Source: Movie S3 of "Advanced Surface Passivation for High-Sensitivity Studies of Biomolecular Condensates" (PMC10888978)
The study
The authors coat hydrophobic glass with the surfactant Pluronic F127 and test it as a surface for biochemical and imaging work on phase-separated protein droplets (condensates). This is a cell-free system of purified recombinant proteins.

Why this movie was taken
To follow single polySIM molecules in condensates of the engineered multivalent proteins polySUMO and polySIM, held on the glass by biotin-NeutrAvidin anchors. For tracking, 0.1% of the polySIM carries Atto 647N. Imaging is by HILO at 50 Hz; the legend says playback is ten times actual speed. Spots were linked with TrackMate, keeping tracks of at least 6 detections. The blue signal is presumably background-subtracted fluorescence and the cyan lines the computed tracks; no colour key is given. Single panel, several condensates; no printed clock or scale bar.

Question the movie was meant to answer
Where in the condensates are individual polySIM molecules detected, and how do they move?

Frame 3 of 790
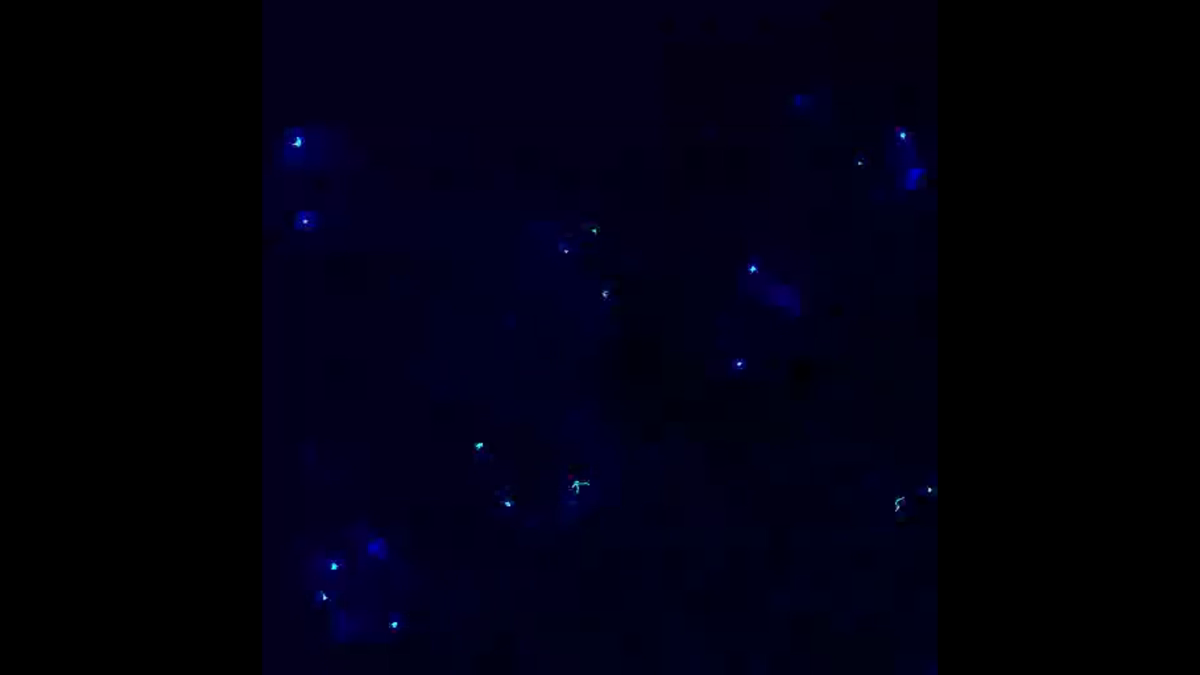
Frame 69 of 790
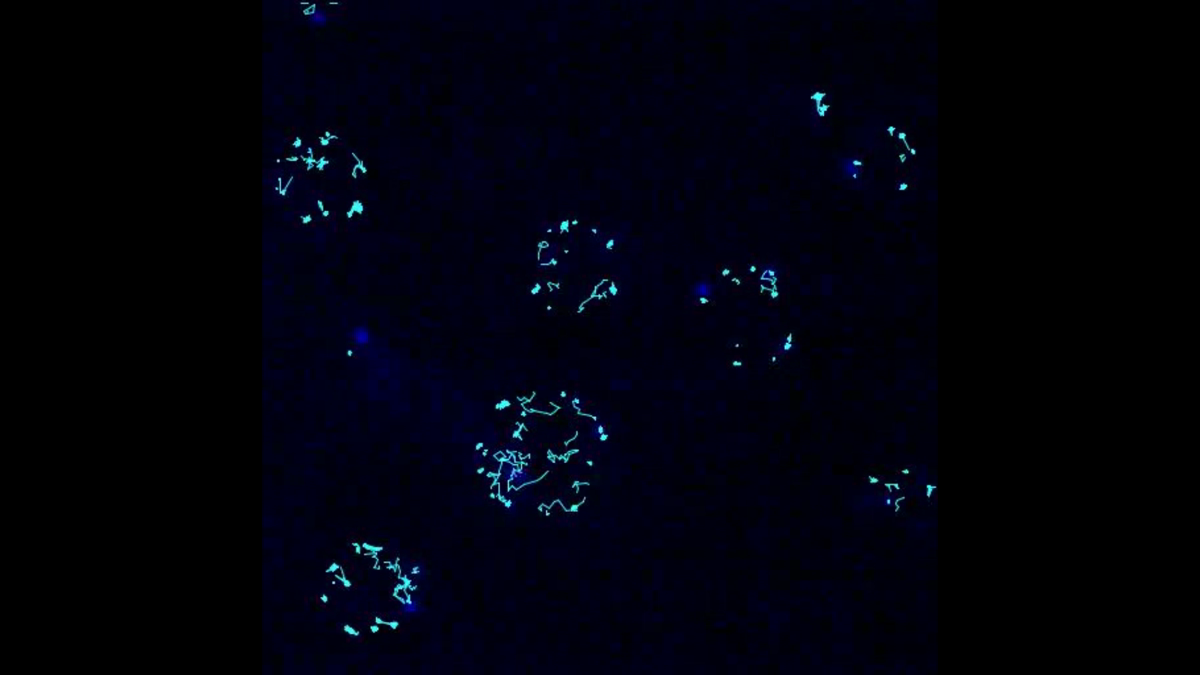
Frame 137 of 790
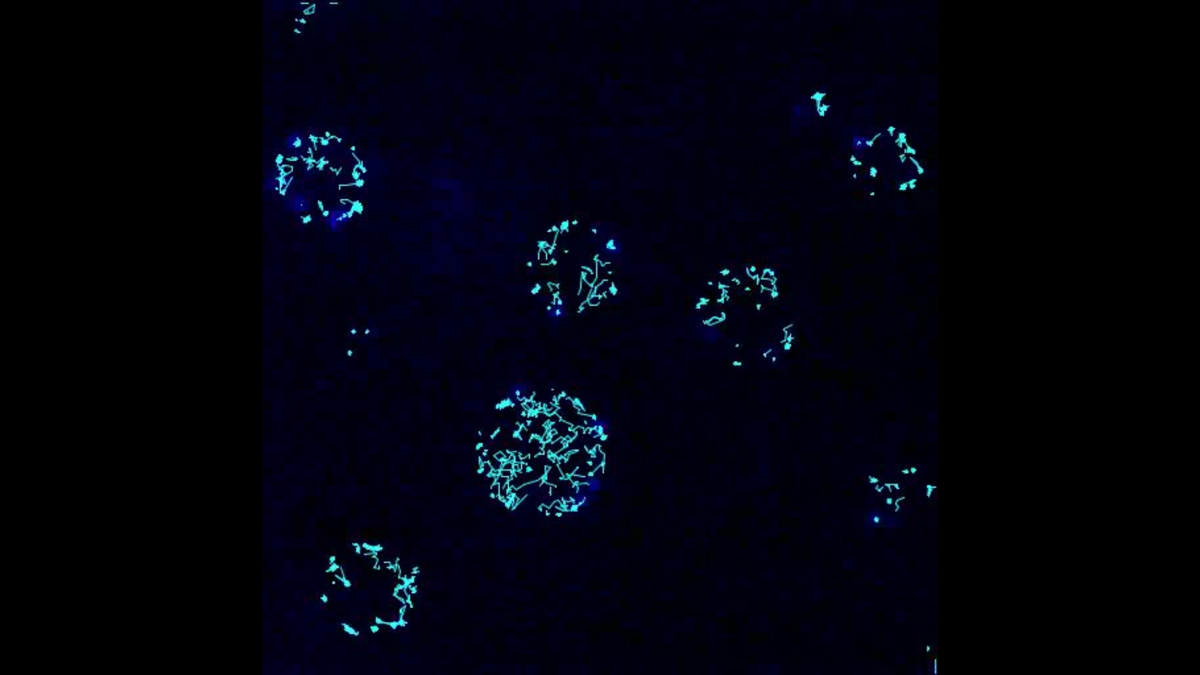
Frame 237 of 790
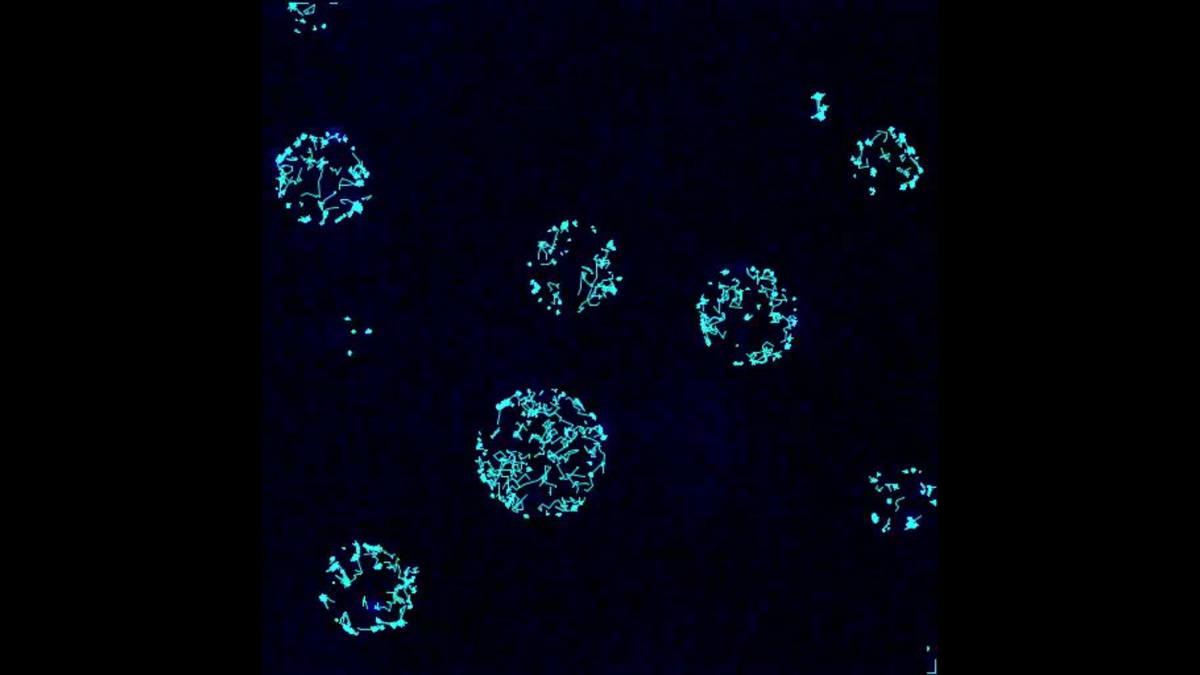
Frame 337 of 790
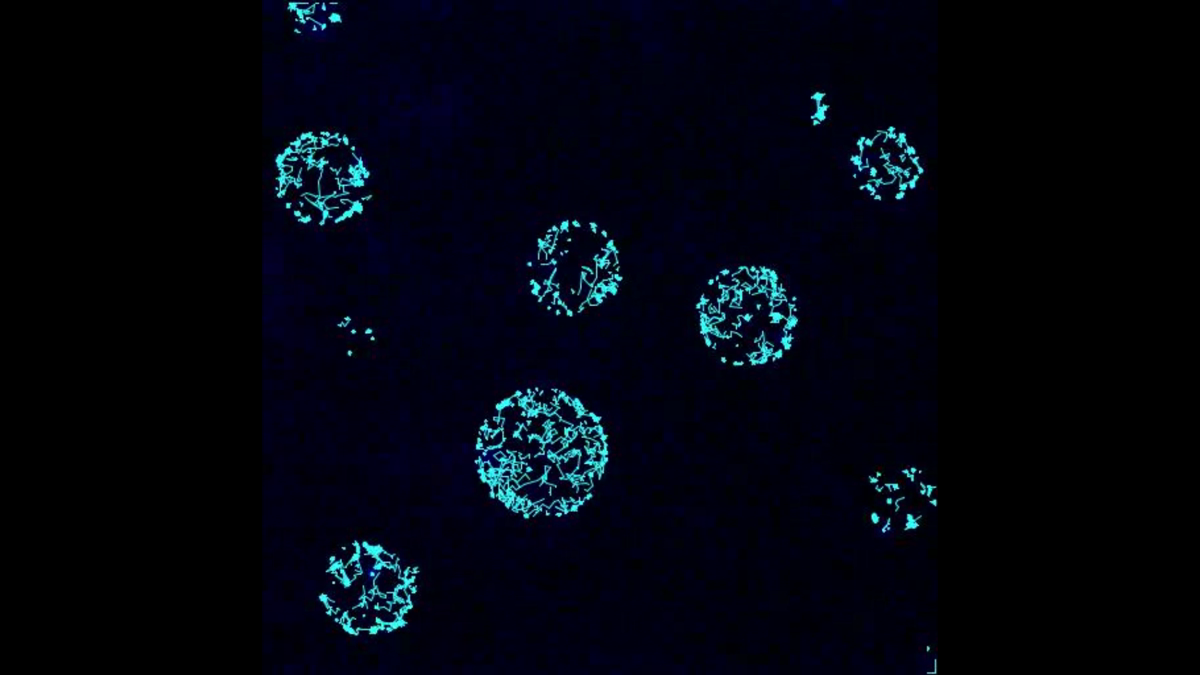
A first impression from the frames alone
Held polySIM concentrates at the droplet surface, while mobile polySIM occupies core and rim about equally. Seen: between about frames 25 and 92 compact tracks form rings around nearly empty middles in several droplets, and long paths fill interiors later. Earlier measurement recorded in the notes, from the companion movies: immobile tracks cover about 37% of the rim and 5% of the core; mobile tracks cover about 42% and 46%. Established: SUMO–SIM contacts are weak and reversible, so a uniform liquid alone does not predict a held population at the surface. Inference: chains may be held by an interfacial layer with slower exchange, by adsorption at the contact line, or by anchors at the droplet foot. A general optical preference for edges should enrich both classes. It remains possible that movement in depth along a steep side wall looks immobile in projection.

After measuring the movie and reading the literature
Held molecules ring droplets; authors already report it
In 7 of 7 larger protein droplets in one field, polySIM molecules that stay put gather in a thin layer at the edge while moving ones spread through the whole droplet, a contrast the authors already plot and try to explain.

What could not be tested comes first: no 3D tracks, other focal heights, binding mutants or second field are available, so cause and generality stay open.

Within this one field the observation holds. Some polySIM chains wander and others stay put, and the authors' companion movies draw the two classes separately. In 7 of 7 larger droplets the held class covers 36-47% of the outer 250 nm but 6-13% of the core; the mobile class covers both about equally. By newly drawn pieces, the held class is 3.6-5.9 times denser at the rim, the mobile class 0.9-1.6 times. It is already so before frame 200, 7 of 7, and for rim widths of 150-350 nm. The layer is about 0.2-0.3 um deep. Two measurements run the other way. Late new held pieces favour the core, 15 rim to 31 core, apparently because the rim is crowded: its empty pixels still fill 3.8 times faster. And the idea that interiors fill later is weak (p=0.08).

Is it holding, or geometry? Uniform diffusion in a simulated sphere gave no meaningful held rim excess, with or without static molecules; a static shell did. Yet the label 'immobile' is not enough: chains sliding freely on a steep wall could be called immobile 42-86% of the time. What speaks for holding is shape. Held rim marks are round in 7 of 7 droplets, whereas sliding would stretch them along the rim, and mobile rim marks are stretched in 7 of 7. Very slow sliding or motion purely in depth remains possible. Entry from the surface with uniform binding sites raises bound and free chains alike in all 12 cases run, so it does not explain an excess of one class. Anchors at the foot fit poorly, since contact angles near 150-160 degrees place the foot inside the projected core (inference).

So surface holding is likely, but more sites, slower exchange, stiffness or altered chain shape cannot be told apart.

None of this is a new discovery. Fig. 5E shows the immobile ring, Fig. 5F plots the lower mobile fraction at the rim (n=7, P=0.0005), and Fig. 5G proposes more available sites there; the text adds surface tension and the journal version other causes. Related boundary holding is known for FUS and mRNA. What is added here is a stricter check: each class's density, the layer depth, and tests against projection and entry effects.

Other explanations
1. Wall motion in depth read as immobility, about 10%. For: constrained sliding at D=0.1 is classed immobile 42% (noise 25 nm) or 86% (noise 12 nm), 17-40% at 0.2. Against: such tracks would be elongated along the rim by 0.44-0.65, at D=0.01 by 0.13-0.19, at 0.003 by 0.05-0.07; measured -0.009+/-0.016, 7 of 7 droplets near zero. The a check 'surface-diffusing shell' only started molecules at the wall and did not keep them there, so it is not used here. Pure z motion is not excluded.

2. Uniform diffusion plus confinement and filter, about 5%. Against: no meaningful immobile rim excess (at most 20 vs 19 and 6 vs 5%). For: these simulations did lower %mobile at the rim in most cases (e.g. 60-67 vs 66-72 with static molecules at equatorial focus), so part of the paper's fraction difference may be geometric. The elongation of mobile rim tracks matches bulk diffusion with D 0.1-0.2 (0.17-0.20), so it is no sign of a sliding layer.

3. Entry kinetics with uniform sites and bleaching, about 5% as sole cause. Tested in 12 parameter sets: bound molecules do pile up at the rim (2.7-64 fold) but free ones pile up equally, and the bound fraction differs by at most 2 points between rim and core. The data show excess only in the immobile class.

4. Contact line or anchors, about 5%. Fig. 4D shows contact angles near 150-160 degrees, 161+/-7 at 1 ug/ml with about 11 anchors per 100 um2. The foot is then about 0.33-0.5 R and lies inside the projected core (inference). The anchor dose in this movie was not found stated.

5. Optical edge preference, about 5%: should enrich both classes. A class-dependent detection bias is not excluded.

6. Local stiffness, conformation or SUMO/SIM ratio rather than more sites: not separable.

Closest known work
Nearest: PMC10888978 (opened) and its journal version PMC11145189 (opened): same data and the same contrast with a site-density explanation. Left as new: per-class density, layer depth, roundness test and simulations, i.e. tests of their result.

PMC12047979 (opened): FUS droplets; trapping nanodomains move to the periphery with ageing or guest molecules. Similar surface trapping, different protein and trigger.

PMC10526803 (opened): mRNAs confined at stress granule and P-body boundaries in cells. Same kind of boundary holding, RNA and in cells.

PMC11424094 (opened): theory of interface resistance and bouncing of sticker polymers; no map of held molecules.

PMC12262706 (opened): tethered FUS condensates, diffusion; no rim-held population in the passages read.

PMC9748015, PMC10771815 (not opened, abstracts only): simulated chain conformation at interfaces.

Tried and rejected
Rebuilding raw fluorescence from the blue channel of media-6 and media-7 for independent tracking: overlays and compression hide spot centres. Uniform diffusion, uniform static fraction, thick slab, low focus: no immobile rim excess. A check 'surface-diffusing shell' was not constrained to the wall; withdrawn as evidence against sliding and replaced by constrained runs, which show that the immobile label alone cannot exclude sliding. Entry-kinetics rival: I earlier gave it weight as a contributor; 12 simulated cases give equal bound fractions, so it is lowered. Interiors filling later: weak (p=0.08). Late reversal 15/31 of new immobile pieces: crowding, checked by filling rate. First noise setting gave simulated blobs of 42 nm vs 32 nm measured; at 12 nm noise they match at 32 nm. Literature searches found no earlier polySUMO/polySIM surface-holding report.

